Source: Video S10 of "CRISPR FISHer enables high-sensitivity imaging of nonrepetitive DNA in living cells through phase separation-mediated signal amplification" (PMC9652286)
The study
The authors develop CRISPR FISHer, a system to label chosen DNA sequences in living cells. Nuclease-dead Cas9 and a guide RNA carrying PP7 aptamers bind the target; a trimer-forming GFP fusion (foldon-GFP-PCP) binds the aptamers. They apply it to chromosomal loci, small extrachromosomal circular DNAs (eccDNAs) and viral DNA.

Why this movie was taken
It is part of a comparison of the motion of eccDNAs, linear versions of the same sequences and chromosomal loci. The frames are labelled "Linear eccPRKCB": a linear version of this eccDNA, amplified by PCR and transfected into living human U2OS cells, with the guide targeting the eccDNA junction sequence. Green is foldon-GFP-PCP, meant to mark the target DNA. Left: 3D view of the green signal in a bounding box. Right: tracks in 3D on axes in µm, with colour bars labelled "Distance from Origin" and "Time"; scale bar 4 µm. The matching figure covers about 5 min; no clock is printed and the frame interval is not given.

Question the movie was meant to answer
How do individual foci of the linear DNA move over time, and over what distances?

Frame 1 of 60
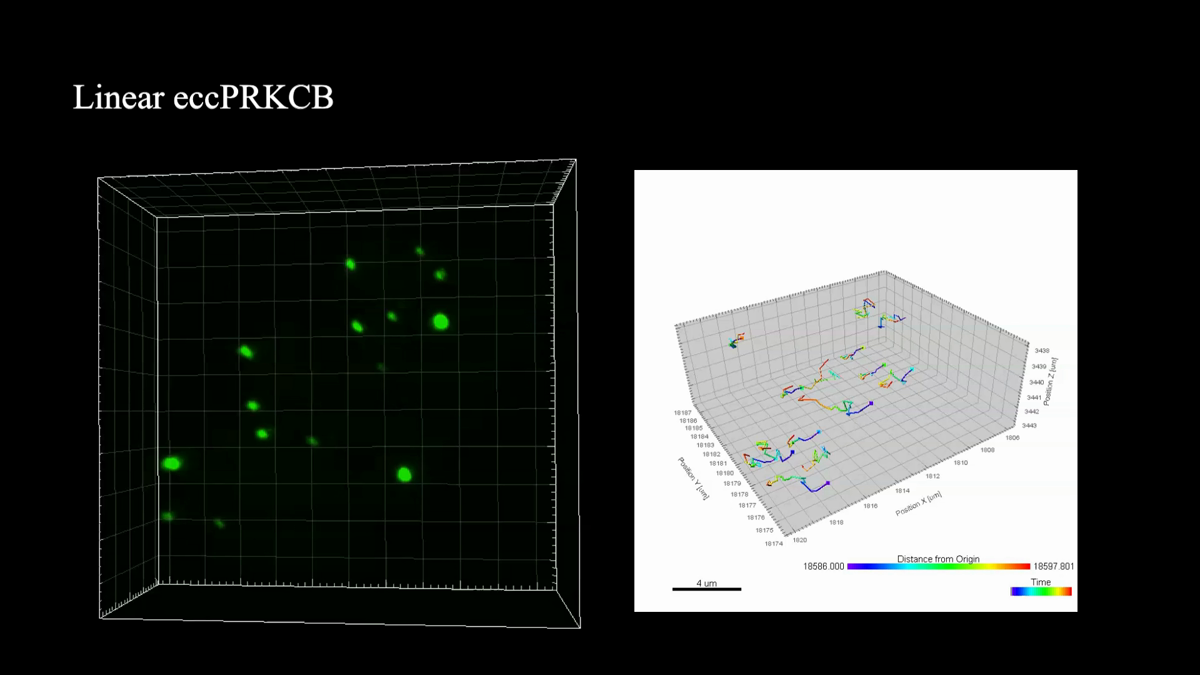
The system is a living U2OS cell carrying transfected, PCR-made linear DNA with the eccPRKCB sequence. Dead Cas9 and its guide should bind the junction sequence, and the guide's PP7 aptamers recruit foldon-GFP-PCP. Because foldon trimerises, each GFP complex can capture further aptamer-bearing guides, building a bright focus even at a single target site. Unlike a chromosomal locus, a short free fragment is not tethered to a long chromatin fibre, so its motion should depend mainly on its size, crowding and binding to surrounding structures. The experiment asks how far such fragments roam.

At the start, about fifteen separate foci sit on a very low diffuse background, so much of the detectable reporter is concentrated in assemblies. Three are much larger and brighter than the rest; they may be clustered or end-joined DNA copies, or reporter aggregates without DNA, which GFP alone cannot distinguish. No nuclear marker is shown, so their compartment is inferred.

This frame cannot show motion itself, but the tracks are already plotted for the full recording: some foci stay within about a micrometre, while others wander a few micrometres. The "Distance from Origin" values, near 18,590, fit distance from the stage's coordinate zero, not displacement from each focus's start.

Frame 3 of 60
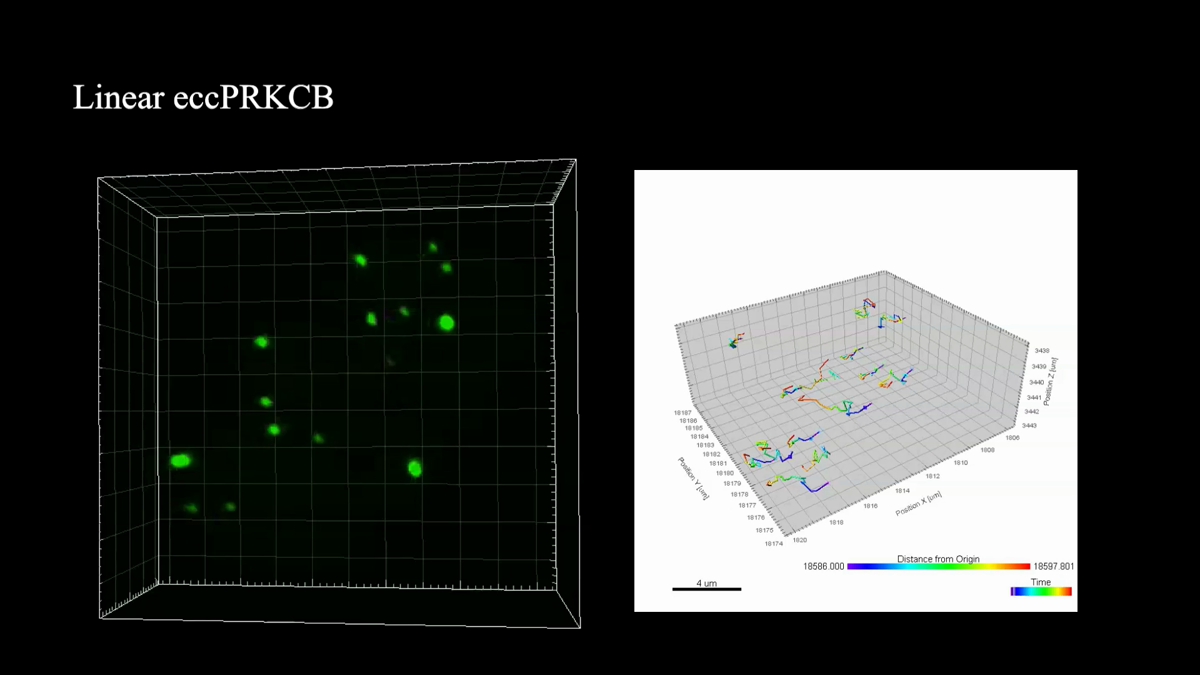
The labelled foci mostly travel together over this interval, which points to movement of the whole nucleus or cell, or stage drift, rather than independent movement of each DNA fragment. All fifteen foci persist, and nearly all shift the same way by about the width of a small focus, so their arrangement is largely preserved.

On top of this shared shift, some foci move individually. The two dim foci near the lower left edge change position relative to each other: one advances about twice as far as most, while its neighbour takes a different heading. The large focus at upper right lags behind the group. These differences are what free diffusion, crowding or transient binding could produce, but one interval cannot separate those causes.

This qualifies the earlier note: the plotted wandering of a few micrometres may include shared drift, since the ends of several tracks run roughly parallel. Nothing shown indicates that drift was subtracted, so relative positions are the safer measure of DNA mobility.

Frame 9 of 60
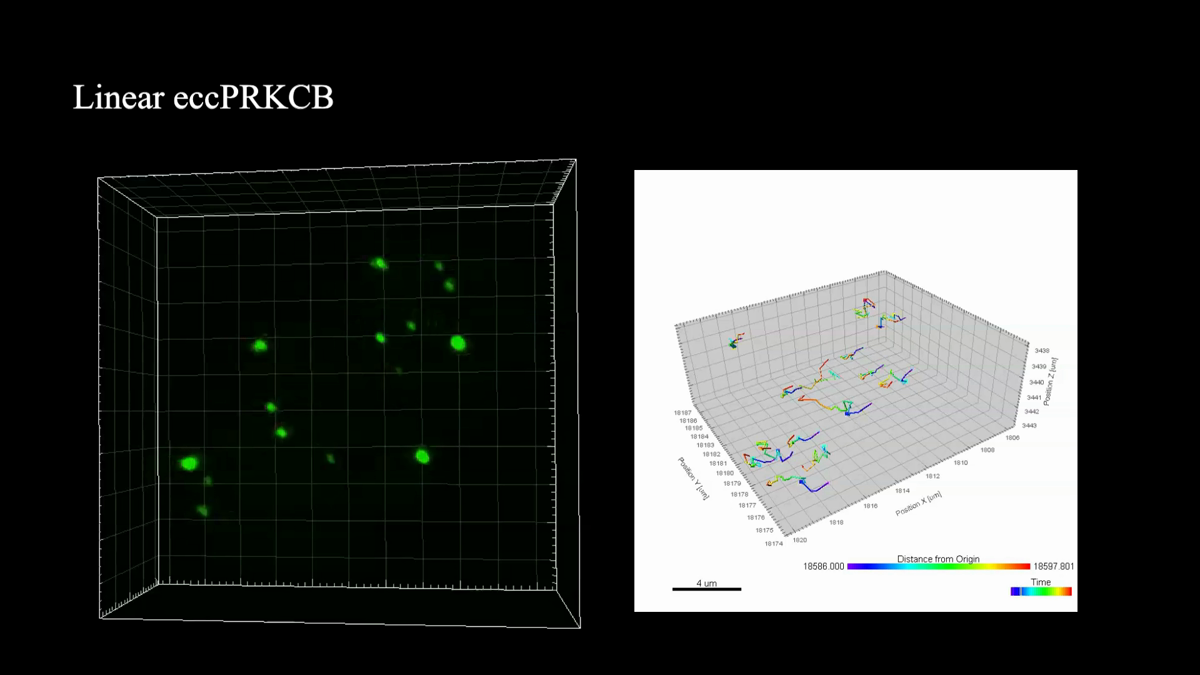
The linear DNA foci now move relative to one another, so uniform drift no longer explains the motion. The group on the upper right side first shifts slightly, then moves down nearly together, while foci on the left hardly follow. Turning or deformation of the nucleus could produce such a gradient. The large lower right focus moves the opposite way, however, and rigid rotation alone would not do that.

The clearest individual mover is one of the two dim lower left foci. It travels early in the interval, probably about 2 µm judging from the track axes, to beside the large left focus, then edges away without merging. The two dim foci are too alike to be sure which one moved, but either pairing requires a large step. Such a step fits an untethered fragment, though transport or local flow is not excluded.

All fifteen foci persist. The large upper right focus no longer lags, so its earlier lag was not evidence of stable anchoring.

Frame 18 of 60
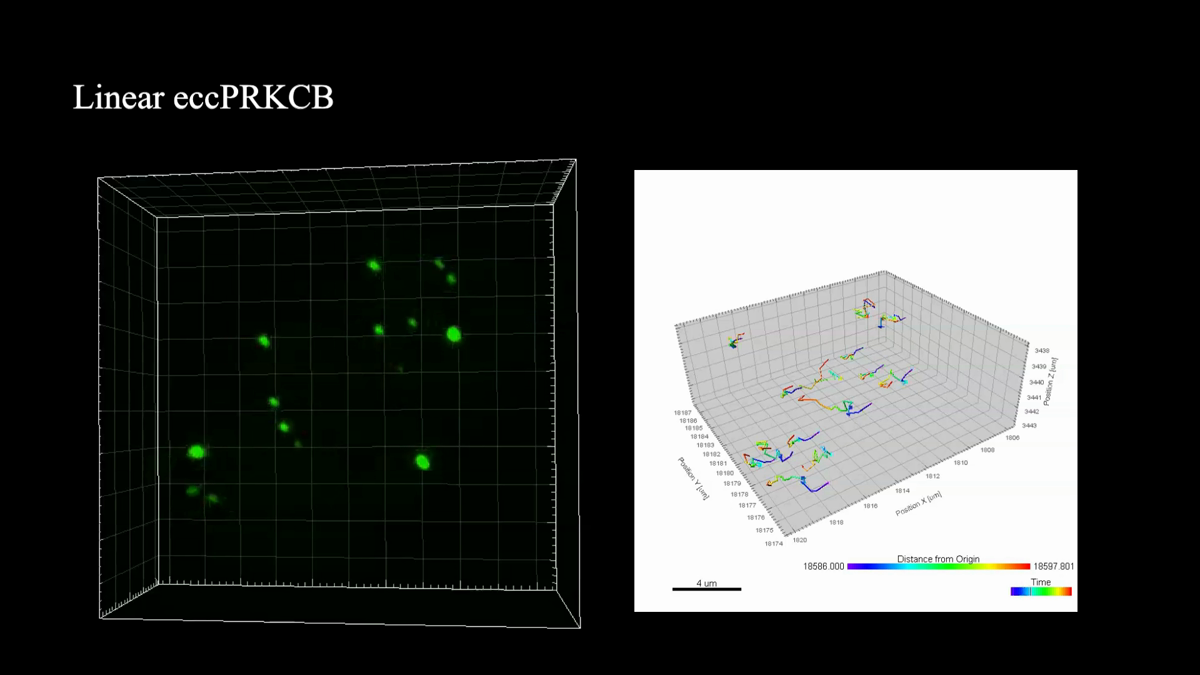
The linear DNA foci now differ clearly in mobility. The transfected copies should share one length, so this suggests that local surroundings, binding or clustering matter. The dim focus that began left of the large lower right one takes two moderate steps, then jumps about 1.5 µm toward the left-hand pair and stops beside it without merging, a net shift of roughly 1.8 µm. The two dim lower left foci also rearrange, from stacked to side by side. The faintest focus, near the centre right, seems to stand still, but video compression repeats its image unchanged while its neighbours shift, so it says nothing about confinement.

The left-hand pair keeps nearly constant spacing while drifting together, as if sharing one domain, although shared drift alone could also preserve the spacing. The upper right group partly reverses its earlier descent while the large lower right focus edges downward, so slow nuclear deformation remains plausible. All fifteen foci persist; a brief extra dim spot at lower left adds no total signal and may be a focus moving during the z-scan, so I would not call it splitting.

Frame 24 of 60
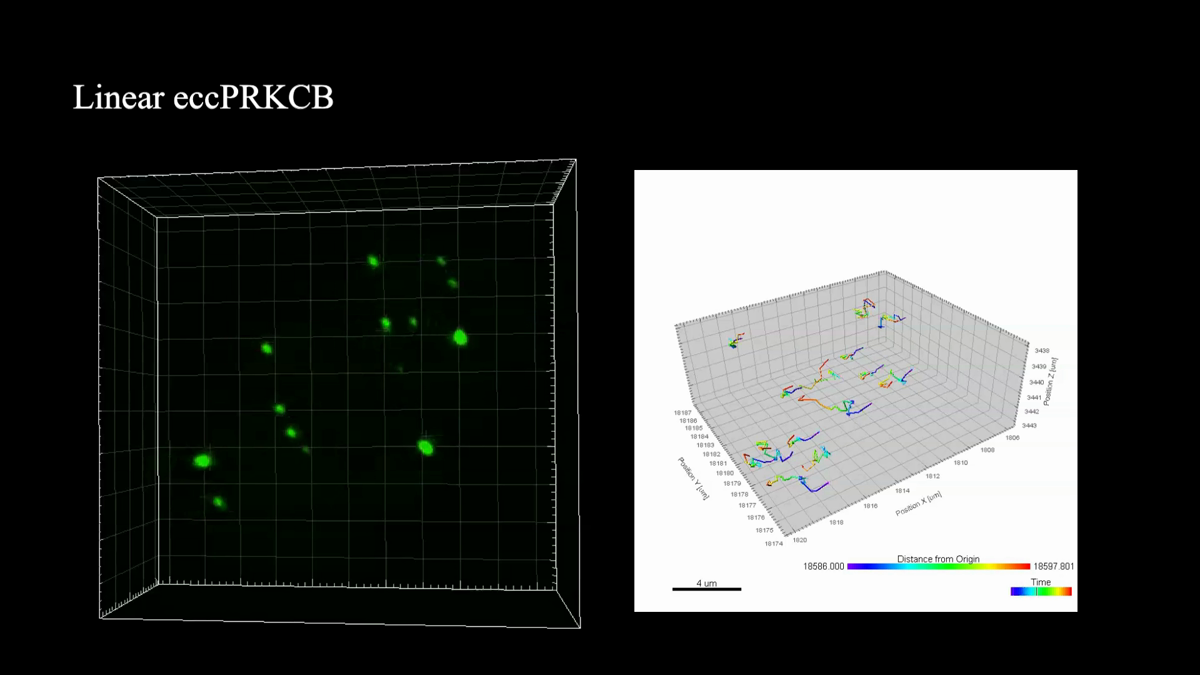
The two dim lower left foci come together: side by side at first, they overlap as one elongated patch midway, and by the end only one compact focus remains, nearly twice as bright at its peak as either was. Its total signal about equals that of the two foci before they met, so both labelled assemblies are probably still there and loss of one is unlikely. Two DNA fragments that meet and stay close, by binding each other, end-joining or sharing trimeric reporter bridges, would add their signal this way. One view cannot fully exclude one fragment passing in front of the other, so fourteen foci are now resolved, but fusion of the DNA itself is not established.

The focus that jumped toward the left-hand pair now drifts with it, swinging out slightly midway and returning to the same spacing, over roughly 0.4 µm. This could be capture in a shared domain, but the neighbouring large focus drifts similarly, so shared drift explains part of it. The large lower right focus instead climbs, mostly late, by roughly 0.7 µm, so its size does not immobilise it. The faintest focus again cannot be judged, because its image is hardly refreshed by the video compression.

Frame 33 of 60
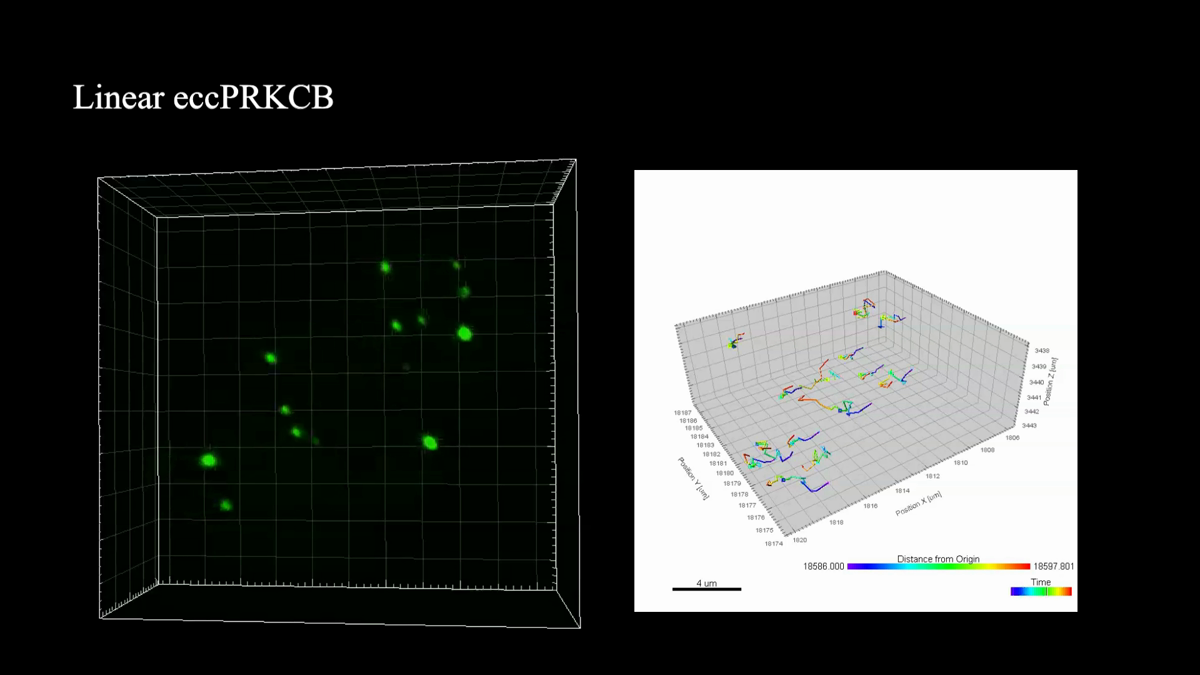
The linear DNA foci mostly drift the same way again, with no long individual jump, so much of this displacement may belong to the nucleus or cell. The drift is uneven: the three uppermost foci travel about twice as far as the large foci, and the upper right one of them closes on the large focus below it. This fits slow deformation or turning of the nucleus with some local motion added.

The dim focus beside the left-hand pair changes its spacing, swinging closer to the nearer member and then backing off. This qualifies my earlier reading of capture: it is probably loosely confined, not fixed to its neighbours.

The lower left focus where two had met stays single, although its outline is irregular midway, and it keeps roughly the combined signal of the two. A brief overlap in projection is now less likely, and lasting association of both copies is the simplest reading. The faintest focus shifts a little with its neighbours late in the interval, as shared drift would carry it. All fourteen foci persist.

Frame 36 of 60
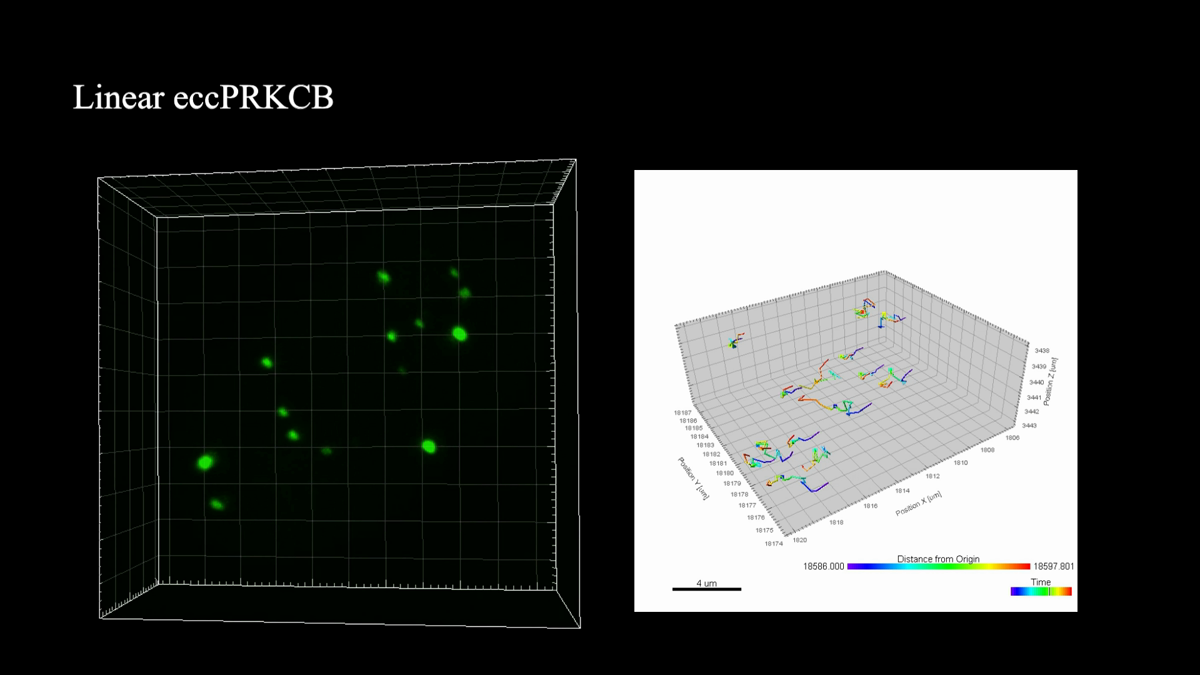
The dim linear DNA focus beside the left-hand pair breaks away, moving roughly 0.8 µm across and against the small shift of its neighbours. The gap to the nearer member of the pair widens by about three quarters, while the pair keeps its spacing. The fragment heads back broadly toward where it came from, so my earlier reading of capture is too strong; a transient contact or a stay in a loose chromatin pocket fits better. Its countercurrent step cannot come from shared drift, though diffusion and local flow both remain possible.

Most other foci shift by only about 0.1 to 0.35 µm. Two upper foci go roughly 0.5 µm, and the topmost pair at upper right draws closer, consistent with uneven nuclear movement plus local motion. The lower left focus where two had met moves sideways more than most and looks elongated, but still does not resolve into two. The faintest focus roughly follows its surroundings. All fourteen foci persist.

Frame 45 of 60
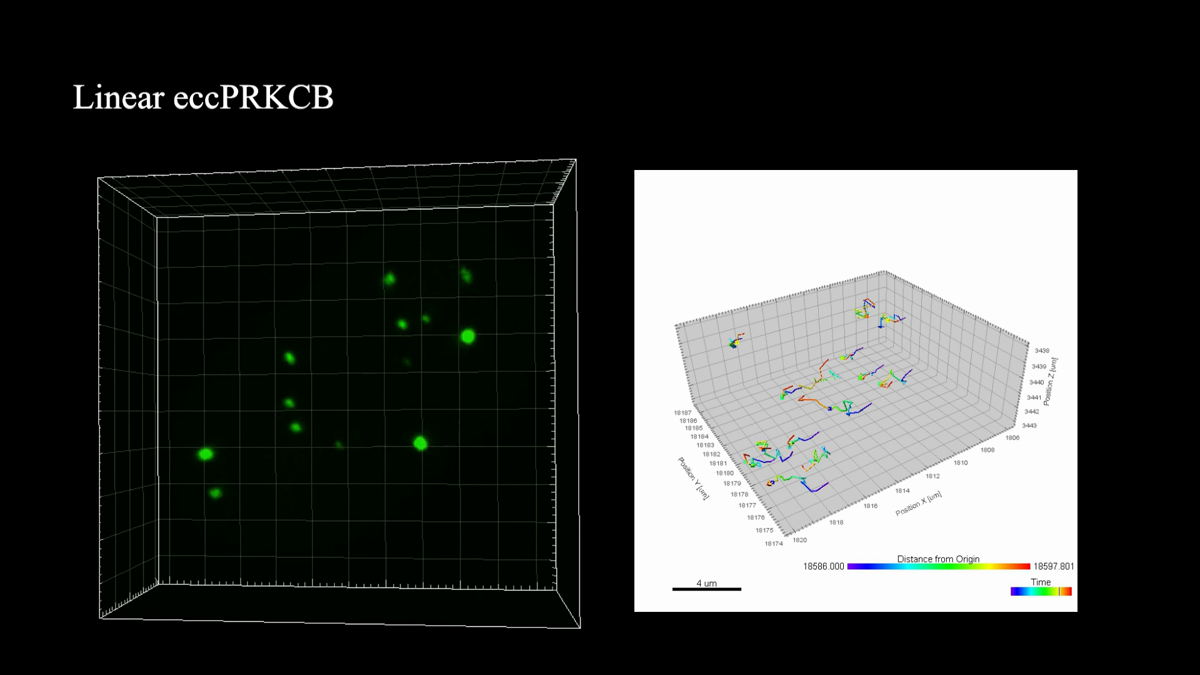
Two upper right foci of linear DNA now come into contact, merging into one uneven, two-lobed patch. The lower partner closes most of the gap in one step, and they remain together to the end of the interval. Binding or shared reporter bridges could hold them, but overlap in depth is possible, since the patch is no brighter at its peak than its brighter partner was.

The lower left focus, formed where two had met, briefly opens into adjoining lobes and then becomes compact again. Each lobe is about as bright as the whole focus before and after, and their sum exceeds it by more than half. Two separating copies would each be dimmer, so the same assembly was more likely caught twice while moving during the z-scan; the large lower right focus stretches at the same time point.

The dim fragment near the left-hand pair swings more than 1 µm farther out, then comes partly back, as in loose confinement. The focus above that pair steps late, roughly 0.6 µm, while the pair itself shifts much less. The large lower right focus moves roughly 0.6 µm against most of the others, so local mobility again adds to shared drift. The faintest focus still follows its surroundings.

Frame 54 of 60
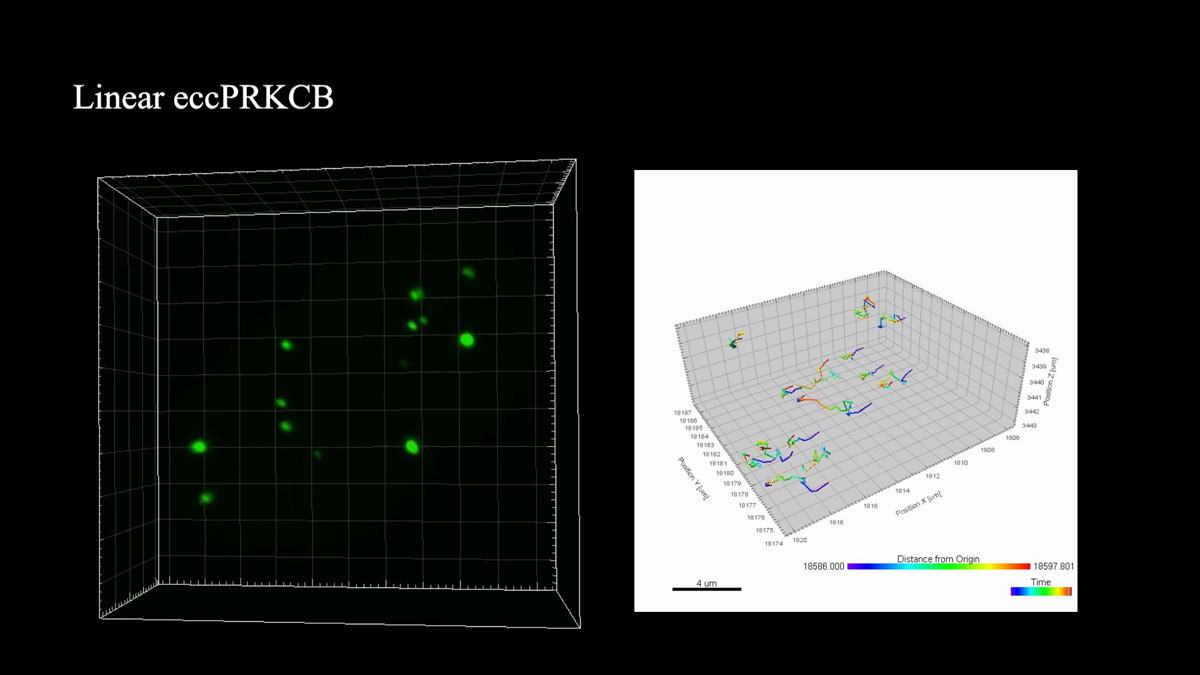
The linear DNA fragments show clear individual motion again. The upper focus left of the merged upper right patch moves roughly 1.5 µm toward the foci below it, with small steps first and one of about 0.9 µm last. Its neighbours do not share this path, so nuclear drift cannot explain it; an untethered fragment escaping a local cage would give such unequal steps, though directed transport is possible. Just below, two foci halve their spacing, mainly because one jumps midway, yet they stay separate.

The dim fragment beside the left-hand pair travels about 1 µm, first approaching the pair and then turning away. Roughly half of this matches the pair's own shift, so loose confinement still fits better than attachment.

The upper right patch stays joined throughout, making a brief crossing in depth less likely. Its total signal drops by about a fifth, though, so one partner may be partly hidden behind the other or have lost label. The large lower right and large left foci both stretch briefly at the same time point, which points to movement during the z-scan more than to separate copies. The faintest focus barely moves, much like its nearest neighbours.

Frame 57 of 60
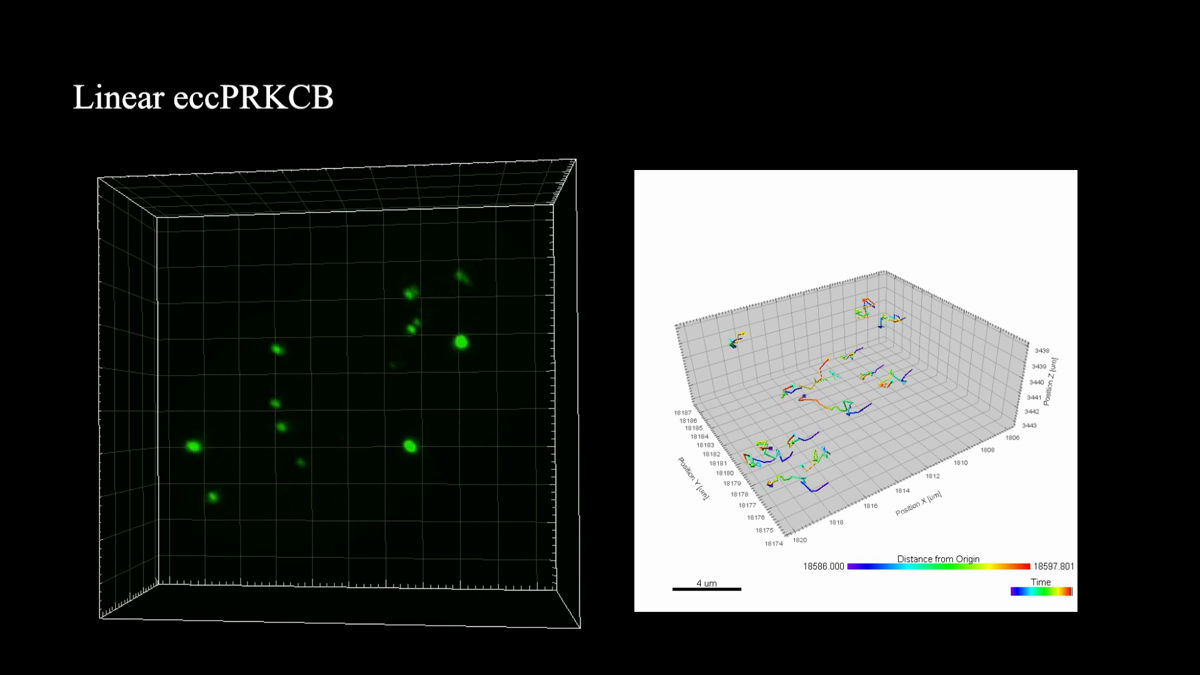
Most of the linear DNA foci again drift the same way, by roughly 0.3 µm judged from the track axes, so the nucleus or cell probably carries them, while a few fragments move on their own. The dim fragment near the left-hand pair travels furthest, nearly 1 µm. Its gap to the nearer member hardly changes because it swings around that focus, and the pair keeps its spacing, as expected for a fragment roaming a loose pocket rather than bound to a neighbour.

The lower left focus, probably two associated copies, moves against the drift as one unit, so association has not immobilised it. The two close foci at upper right narrow their gap further and nearly touch, but remain distinguishable. The large lower right focus shifts least.

The faintest focus moves about twice as far as the large focus near it, so low brightness does not mark an immobile fragment, though its low signal makes its position less certain.

